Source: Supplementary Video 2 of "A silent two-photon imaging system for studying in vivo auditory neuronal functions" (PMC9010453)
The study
The authors build a two-photon microscope that steers its laser with acousto-optical deflectors instead of moving mirrors, to limit microscope noise, and use it to image the auditory cortex of awake, head-fixed marmosets while sounds are played.

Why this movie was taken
It is one of a pair, with tones rising or falling in pitch; this is the falling one. It shows one field in primary auditory cortex, about 200-300 µm below the surface. Neurons express the calcium sensor GCaMP6s from a virus with a CaMKII-type promoter (grey, brighter when calcium rises). In the middle of a 20 s trial, 73 pure tones of 0.2 s each step down by semitones from 28160 to 440 Hz at 50 dB SPL. Recorded at 23.5 frames per second, motion-corrected, averaged over 10 repetitions and played at original speed. Original pixels are 0.585 µm (653 by 652), rescaled here; no scale bar or clock is seen in the frames checked.

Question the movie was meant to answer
Does fluorescence in this field change during the descending tones, and if so when and in which structures?

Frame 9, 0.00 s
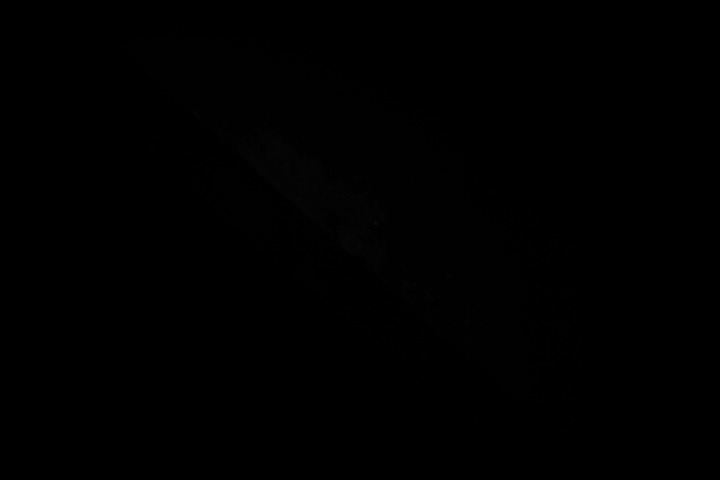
The field holds neurons of the upper layers of primary auditory cortex, probably layer 2/3, in an awake marmoset. They receive sound-driven input from the auditory thalamus and from neighbouring cortical cells. In other work, many A1 neurons fire best near a preferred frequency, and cells with similar preferences tend to lie near one another. Spiking opens voltage-gated calcium channels; calcium binds the calmodulin part of GCaMP6s and raises its fluorescence. The CaMKII-type promoter favours excitatory neurons, and the sensor fills dendrites and axons as well as somata, so diffuse signal between cell bodies can report neuropil. The falling tones should therefore reach differently tuned cells at different times, although GCaMP6s decays over about a second or more, blurring responses across several 0.2 s tones.

The trial should now be in its silent lead-in: the tones last 14.6 s, so if centred they begin near 2.7 s. Only a diffuse band and a few tiny points emerge after brightening, and no soma can be identified confidently. The near-black level and straight-edged signal probably reflect illumination or video processing, so this frame shows neither neuronal silence nor a usable calcium baseline.

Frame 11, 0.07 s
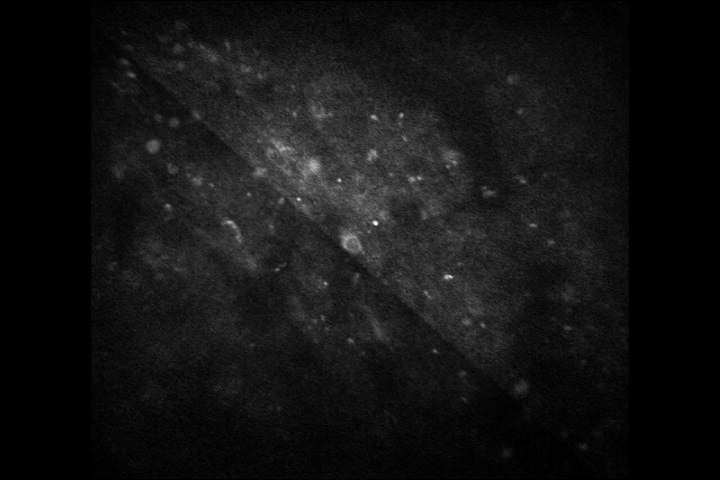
The field has become visible too abruptly for neuronal activity to explain it. Somata, processes and neuropil all brighten within 0.07 s, first on one side of a straight diagonal and then on the other, whereas GCaMP6s usually takes 0.1 s or more to rise and calcium would follow cells, not a straight edge. This supports the earlier reading of an illumination or acquisition start-up. The edge still lingers, so no baseline can be taken yet.

The anatomy is now readable. One neuron beside the edge shows a bright ring around a darker centre, as expected when GCaMP6s fills the cytoplasm but stays out of the nucleus; its roughly 15 µm width suits a cortical soma, probably pyramidal given the promoter. Fainter round bodies are probably other somata, some cut off-centre. A curved strand is probably a neurite, while the small points could be neurites in cross-section or autofluorescent granules. Diffuse signal between them probably comes from neuropil, in tissue still awaiting the tones.

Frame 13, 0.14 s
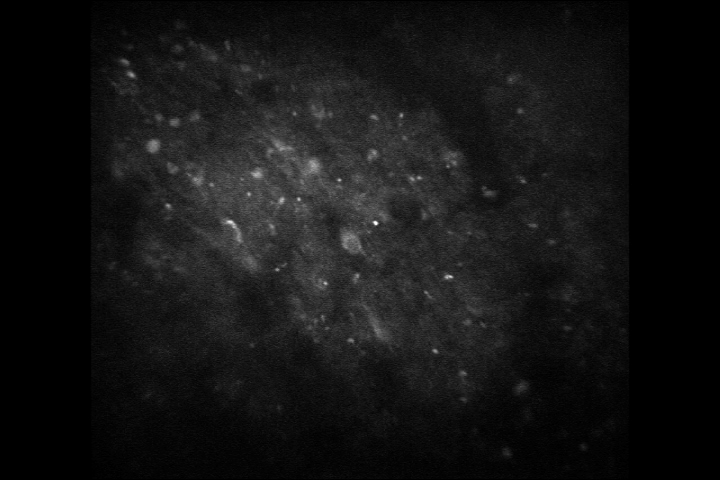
The neurons show no calcium response that can be separated from the start-up. Tissue on the two sides of the diagonal changes in opposite directions: the ring-shaped neuron and its surrounding neuropil dim, while somata and processes across the former edge brighten, until the edge is gone. GCaMP6s needs about a second or more to lose its signal after calcium falls, so a drop within 0.07 s is too fast for calcium clearance and fits illumination evening out. This strengthens the earlier start-up reading.

The ring-shaped neuron keeps a darker centre, though with less contrast, so its nucleus probably still excludes the sensor. A faint thin extension from its soma may be the base of a dendrite. The dark, curved band bordering the labelled neuropil could be the shadow of an overlying blood vessel or a patch with little expression. With the tones probably still more than 2 s away, a resting baseline should be taken only once brightness stays steady.

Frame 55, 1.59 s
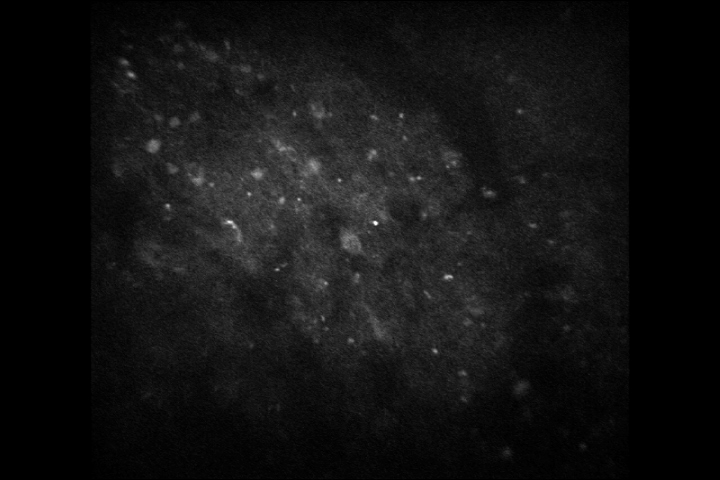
The neurons and neuropil hold a slightly raised signal for about a second, then settle together towards a resting level, with no cell responding before the expected tones. Fluorescence across the labelled tissue stays some 8-10% above its later baseline until about 1.1 s, then loses nearly all of that by 1.59 s. The ring-shaped neuron, the oblique process below it and the tissue beside the curved strand lose more, about 15%, whereas the brightest point beside the ring hardly changes.

A fall over about half a second is slow enough for GCaMP6s to report calcium clearing, perhaps after activity left from before the trial. The rising-tone movie of the same field starts almost level, so a fixed start-up of the microscope is a poorer explanation, although a small depth shift remains possible. The bright point cannot decide, because its centre is saturated. As ten repetitions are averaged, spontaneous spikes at random times would largely cancel, so a steady soma need not be silent. The end of this interval is the better baseline.

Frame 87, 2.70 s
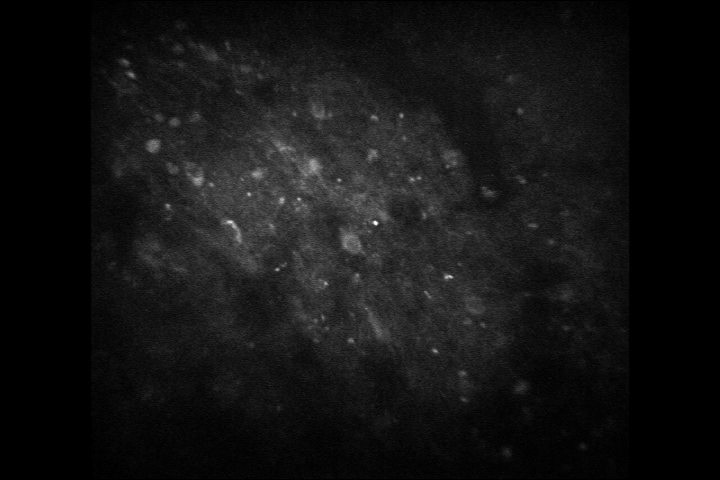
The cortex begins its first response at the end of this interval. The neurons and neuropil stay level until about 2.5 s, then fluorescence climbs across the whole labelled field, reaching about 6-7% above baseline by 2.70 s. The soma up and to one side of the ring-shaped neuron gains about 15%, the ring-shaped neuron and the tissue beside the round dark patch about 10%, and fine oblique strands become easier to see.

Rising calcium is the likeliest cause. A change of depth would dim some structures as others sharpen, but separate patches of neuropil brighten together, while a filled round body near the field's edge changes by only about 2%. The diffuse part probably reports many dendrites and axons receiving sound-driven input at once. In other work, GCaMP6s needed about 200 ms to rise after single spikes (PMC5898788, mouse sensory neurons), so the first tones, near 28-25 kHz, probably began somewhat before 2.5 s rather than at the centred time of 2.7 s. The rising-tone movie also brightens slightly at this time, which suggests a part of the response marks sound onset whatever the pitch.

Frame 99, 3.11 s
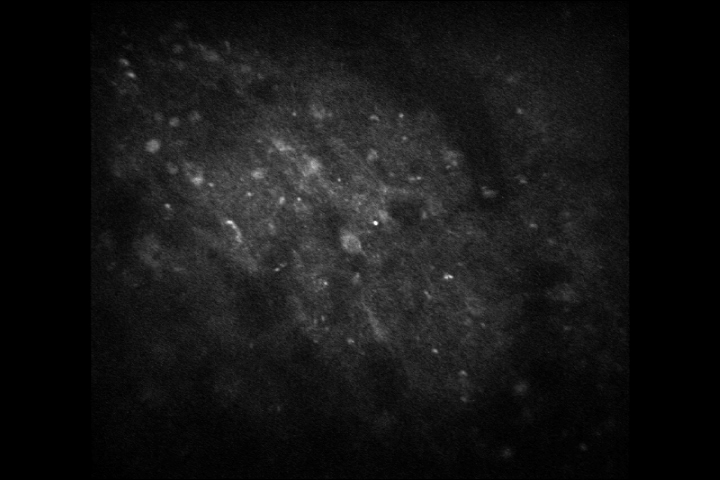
The neurons and neuropil keep gaining calcium, and the cells beside the round dark patch start to stand out. Over these 0.4 s the field climbs from about 7 to 16% above baseline. The pair of bodies and the pale process beside the dark patch rise from about 10 to 33%, the soma up and to one side of the ring-shaped neuron to just over 20%, and the ring-shaped neuron to about 20%. A soma-sized area across the dark, curved band also rises strongly, to about 35%.

The process by the dark patch brightens progressively rather than coming and going, as expected when repeated spikes admit calcium faster than GCaMP6s loses its signal. Small bright points keep their contrast within roughly 10%, so a change of depth cannot account for a rise this broad. If the tones began near 2.4 s, only the first three or four, about 28-23 kHz, have been heard. Such a wide response may combine drive from high frequencies with a reaction to the start of sound.

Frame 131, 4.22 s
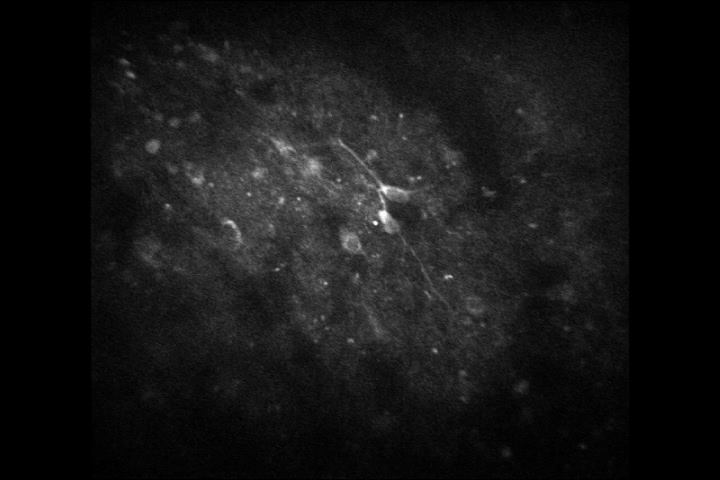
The response builds in two steps, and the second singles out the cells beside the round dark patch. First, the whole field climbs to a peak near 3.5 s, about 21% above baseline, with the ring-shaped neuron near 30%, the soma up and to one side of it near 40%, and the pair beside the dark patch at 50-65%. All then hold or dip slightly until about 3.9 s. From about 3.95 s the pair surges, its lower body reaching about 140% and the body at the branch point about 115% by 4.22 s, while the neuropil gains only a few per cent.

The lower body, branch point and long thin processes on both sides rise together, as expected if action potentials opened calcium channels in the soma and spread into the dendrites. They probably belong to one cell, though overlapping cells cannot be excluded. A separate soma-sized area across the dark, curved band follows to about 65%. If the tones began near 2.4 s, the surge falls at about 18-16 kHz. The response is graded rather than all-or-none across cells: many structures share the early wave, but few join the second. Surviving the ten-repetition average suggests that it repeats, or is very large in a few trials.

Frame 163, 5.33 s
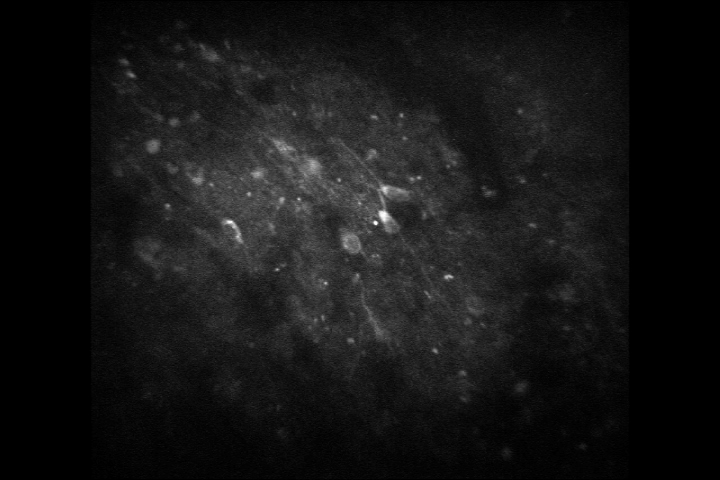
The active pair passes its calcium peak and begins to recover. Its lower soma reaches almost three times its resting signal at about 4.6 s and the body at the branch point more than double at about 4.5 s; by 5.33 s they have fallen to about 125% and 80% above rest. The long processes peak at 4.4 s and lose over half of their contrast by 5.33 s. Thin dendrites have more membrane per volume, so they usually clear calcium faster. If the tones began near 2.4 s, they have fallen from about 17 to 12 kHz, so drive to these cells has probably weakened, though adaptation could also end it.

The lower soma shows a darker, probable nucleus, and the oval body at the branch point looks like a second soma. My one-cell reading at 4.22 s may therefore be wrong: two neurons with crossing dendrites are likelier.

The neuropil and the ring-shaped neuron peak with the pair near 4.5 s, then ease back slightly, and the area across the dark, curved band falls from about 70 to 43%. Against this general decline, the curved strand gains, from about 10 to 23%, and the oblique process also strengthens, so other structures are starting to respond to lower tones.

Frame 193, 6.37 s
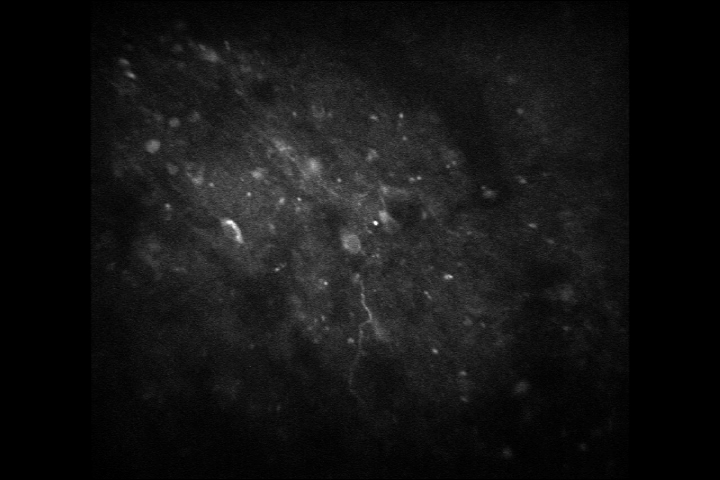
A second set of structures becomes active while the first recovers. The curved strand brightens most, to about 44% above baseline at 6.0 s, and its signal fills out towards a soma-sized oval. It doubles its contrast with the surrounding neuropil as that neuropil dims, so calcium entering a neuron is likelier than a change of depth.

Below the ring-shaped neuron, the oblique process sharpens and a thin side branch appears at about 6.02 s, growing clear by 6.19 s and traceable along its length by 6.37 s. The branch did not grow in 0.3 s; calcium probably rose in an existing neurite, as spikes travelled through it, lifting GCaMP6s above background. Its thin, winding, forked form suggests an axon, though a dendrite is possible, and its soma may lie outside this plane. If the tones began near 2.4 s, those near 12-9 kHz would be driving these structures.

The two earlier cells keep fading, from about 80-125% to 30-45% above rest, and their long processes are almost lost by 5.85 s, consistent with calcium clearance. The general neuropil signal halves, and the ring-shaped neuron falls with it, to about 17%, so it has not yet joined this second set.

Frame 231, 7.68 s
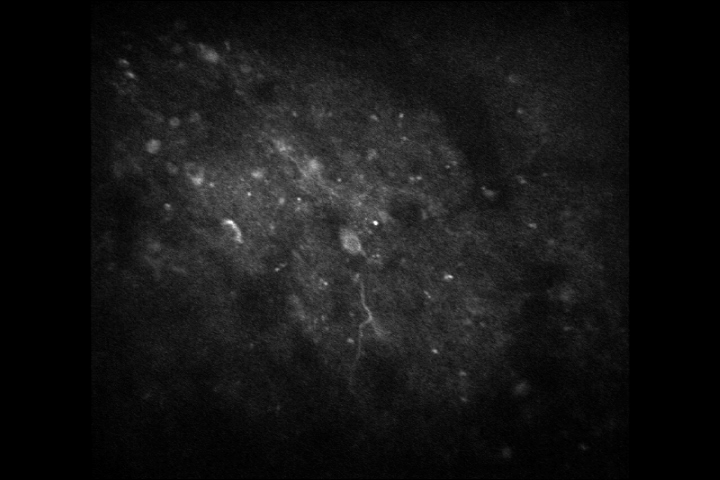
A second wave of activity spreads through the field while the first active pair returns almost to rest. After about 7.0 s the neuropil turns upward again, from about 8 to 15% above baseline. The ring-shaped neuron doubles its gain, from 15 to 32%, its cytoplasm brightening around the dark nucleus, and a short process, probably a dendrite base, emerges from the soma. Fine strands running from the neighbouring soma sharpen, and a soma beyond the curved strand climbs from near rest to about 27%. Another soma-sized body, near the field's margin beyond the neighbouring soma, continues a slow climb from about 41 to 62%.

So many structures rising together, including the diffuse neuropil, fit renewed synaptic input and spiking better than a focus shift. If the tones began near 2.4 s, they have fallen from about 9 to 6 kHz, a range to which these cells may be better tuned.

The forked neurite stays active and strengthens with this wave along both stretches. The curved strand eases from 36 to 28%. The lower soma of the early pair fades from about 46 to 22%, some 3 s after its peak, as expected when spiking has slowed and GCaMP6s releases calcium.

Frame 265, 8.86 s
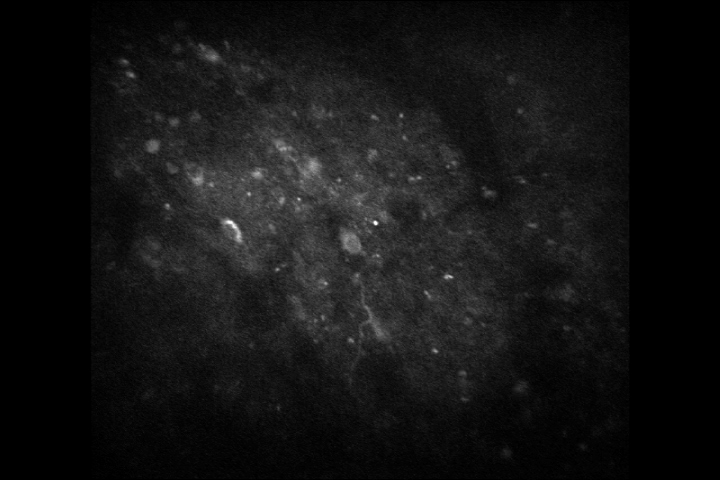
The second wave peaks and then recedes. The ring-shaped neuron reaches about 39% above baseline at 8.0-8.2 s, its largest response so far, and falls to about 20% by 8.86 s. The neuropil, the fine strands beside the neighbouring soma, the soma beyond the curved strand and the thick oblique process peak within about 0.2 s of it. This shared timing supports a network response rather than movement of the tissue. If the tones began near 2.4 s, the peak comes at about 6-5 kHz, and GCaMP6s lags behind the spiking, so the effective tones were probably a little higher.

The forked neurite also peaks near 8 s, at 35-39%, then fades over about a second, as spiking slows and the sensor releases calcium.

The curved strand gains again, to about 42% near 8.6 s, and looks like one edge of a soma-sized oval with a darker centre. My neurite reading may be wrong: it could be a neuron's cytoplasmic rim. The body near the field's margin peaks latest, at almost 70% near 8.4 s, and barely declines, which suggests broader tuning, longer firing or slower clearance.

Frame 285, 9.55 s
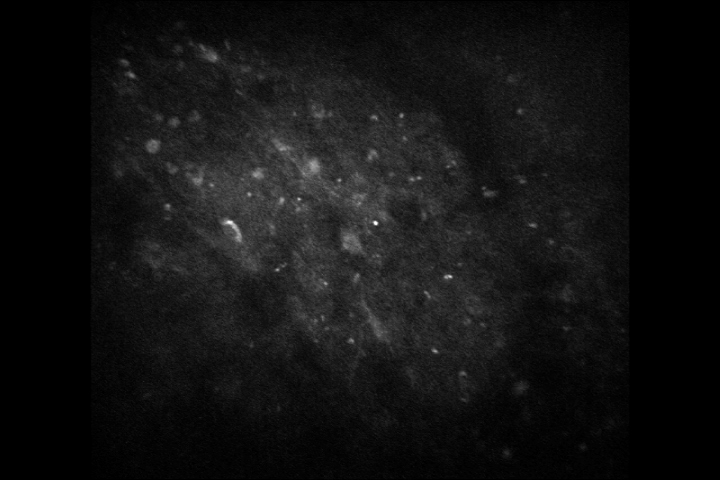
The field recovers from its second wave, and no new cell starts to respond. The neuropil falls from about 7% above baseline back to its pre-tone level. The ring-shaped neuron drops smoothly from 20 to 2%, so its rim loses contrast with the tissue around it; calcium leaving the cell explains this more simply than a different depth. The soma beyond the curved strand also returns to rest. A fall of this size over about 0.7 s is plausible for GCaMP6s once spiking has slowed.

The forked neurite fades without a break, its upper stretch from about 23 to 8% and its lower branch from about 26 to 15%, until the branch is only just traceable. Two bodies hold calcium longer: the curved strand still keeps about 19%, and the body near the field's margin about 50%. Either they stay driven by the present tones or they clear calcium slowly. If the tones began near 2.4 s, those from about 4.4 to 3.6 kHz recruit no further cell that is visible here in the ten-trial average.

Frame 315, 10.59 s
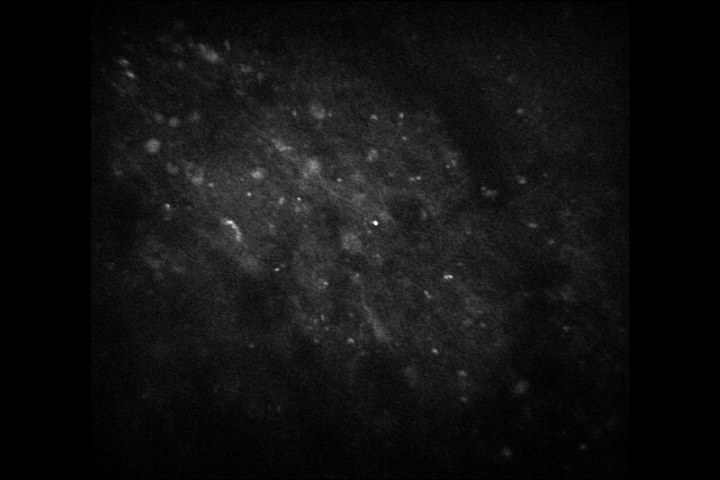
The neurons and neuropil pass through their resting level and fall below it. By 10.59 s the field lies about 8% under its pre-tone signal and the ring-shaped neuron about 15%, so its cytoplasm looks faint and granular. A large, dim soma towards the edge of the field loses more, about 24%. The curved strand returns to rest, leaving only a thin arc, and the forked neurite does the same. Only the body near the field's margin stays clearly raised, at about 36% and sinking slowly.

Fewer spikes than at rest would lower calcium below baseline, so tones outside these cells' preferred range, near 3.6-2.6 kHz if the sequence began near 2.4 s, may be suppressing them. In the rising-tone movie the field likewise falls about 10% under baseline during the low tones and climbs back later, which steady bleaching could not do. Bleaching probably adds to the loss, since a filled body at the field's edge that shows no tone response dims gradually. Depletion after strong activity is another possibility. No cell shows a new calcium rise in this interval.

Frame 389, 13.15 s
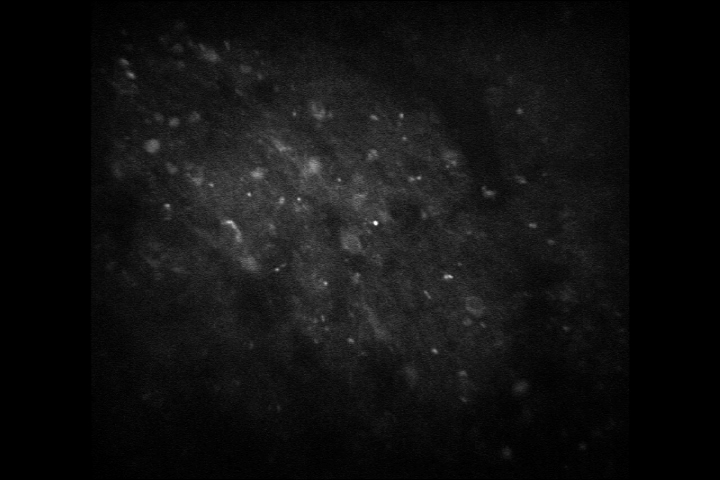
Most of the field stays below its resting level, reaches its lowest point near 12.0-12.6 s and then starts to recover. The neuropil lies about 12% under baseline at that point and about 7% under by 13.15 s, and the ring-shaped neuron moves from about 22 to 14% under. If the tones began near 2.4 s, they fall from about 2.6 to 1.3 kHz, so low tones still seem to suppress most cells or leave them undriven.

The clearest local gain is in the soma-sized body below the curved strand, which climbs from near rest at 11.8 s to about 21% above by 13.15 s, against a dim background. A response to low tones is possible. Its outline and the strand's have changed before, so a different depth is also possible.

A neuron beyond the oblique process becomes visible as a ring around a dark nucleus, yet its signal only moves from about 15% below its pre-tone level to 6% below, in step with the neuropil. That fits recovery towards resting fluorescence, and gives little reason to claim a separate tone response. The body near the field's margin continues its slow loss of calcium signal.

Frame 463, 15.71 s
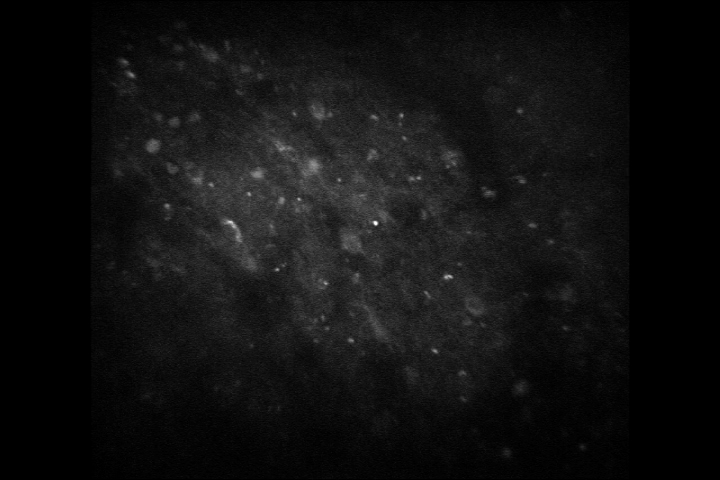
The field makes a small third rise and falls away again. The neuropil recovers from about 7% below its pre-tone level to about 3% below at 14.2-14.6 s, then returns to about 9% below by 15.71 s. Two bodies exceed baseline clearly: the soma up and to one side of the ring-shaped neuron reaches about 22-24% and the body below the curved strand about 35%, both near 14.4 s, and both lose most of that gain within about 1.3 s. A rise and decay over a second or so, shared by separated cells and the neuropil, fits a weak calcium response.

If the tones began near 2.4 s, the peak comes at about 0.9 kHz. The rising-tone movie shows a small field-wide increase near 5.8 s, when it should pass about the same pitch, which agrees but is too slight to settle it. A depth change could still enlarge the rise in the two bodies.

The neuron beyond the oblique process follows the neuropil, reaching only about 3% above baseline before slipping back, so it gives no strong sign of its own response. The ring-shaped neuron stays below its pre-tone level throughout.

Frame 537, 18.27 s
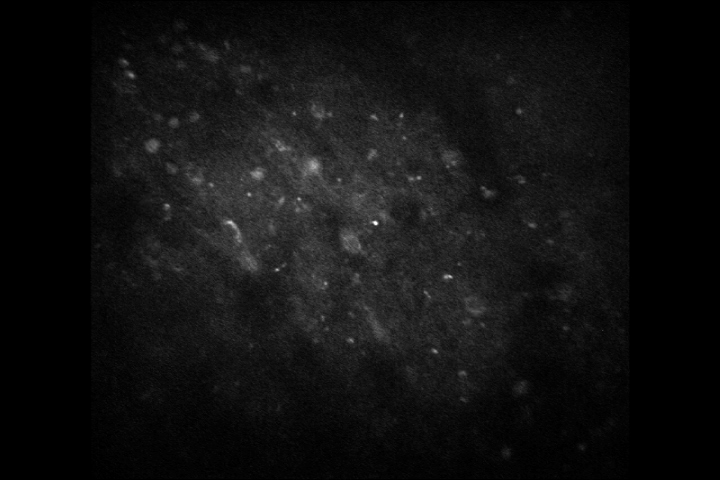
The field stays under its pre-tone level as the sequence ends, with only small fluctuations. If the tones began near 2.4 s, they fall from about 600 to 440 Hz and stop near 17.0 s. The neuropil dips to about 11% below baseline at 17.4-17.8 s, just after the expected end, then recovers to about 8% below by 18.27 s. The ring-shaped neuron goes from 14 to about 5% below, regaining a clearer rim, and the soma up and to one side of it rises from about 2% below to 10% above.

A delayed rise after the tones could be a weak offset or rebound response, with GCaMP6s adding its own lag. It is no larger than earlier fluctuations, and the rising-tone movie shows no similar rise after its last tone, so I would not claim one.

The body below the curved strand brightens to about 22% near 17.0 s, eases, then brightens again to about 24%, seeming to meet the strand as a tapered streak. Such reversals leave changing depth as an explanation for part of its signal. The high-frequency-responsive pair does not reactivate.

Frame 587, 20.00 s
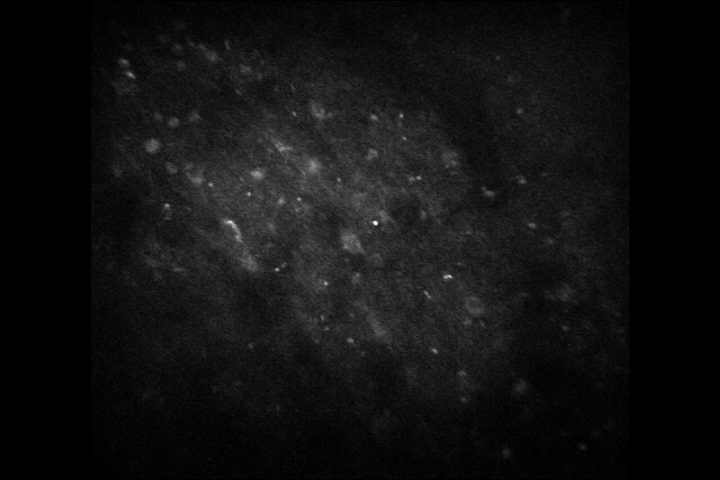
The field settles in what should be the silent end of the trial, about 7-9% below its level before the tones, with no new calcium rise. The soma up and to one side of the ring-shaped neuron peaks slightly at about 18.6 s and dims from 11% above baseline to just below it. That pace could be GCaMP6s decaying after a small late response, although depth change could contribute. The ring-shaped neuron and the neuron beyond the oblique process both remain near or a few per cent under their starting signal, so the second one's visible ring needs no tone response.

Part of the lasting deficit is probably bleaching, since a filled body at the field's edge has lost about 16% with no tone response.

Across the trial, fluorescence changed in waves. A field-wide rise began near 2.5 s and culminated in the pair beside the dark patch at 4.5 s; the curved strand and forked neurite followed near 6 s; a second field-wide wave peaked near 8 s, with the ring-shaped neuron; and a dip below baseline followed. In the rising-tone movie the same pair and neurite respond late rather than early, so pitch, not time since onset or adaptation alone, sets when they respond.

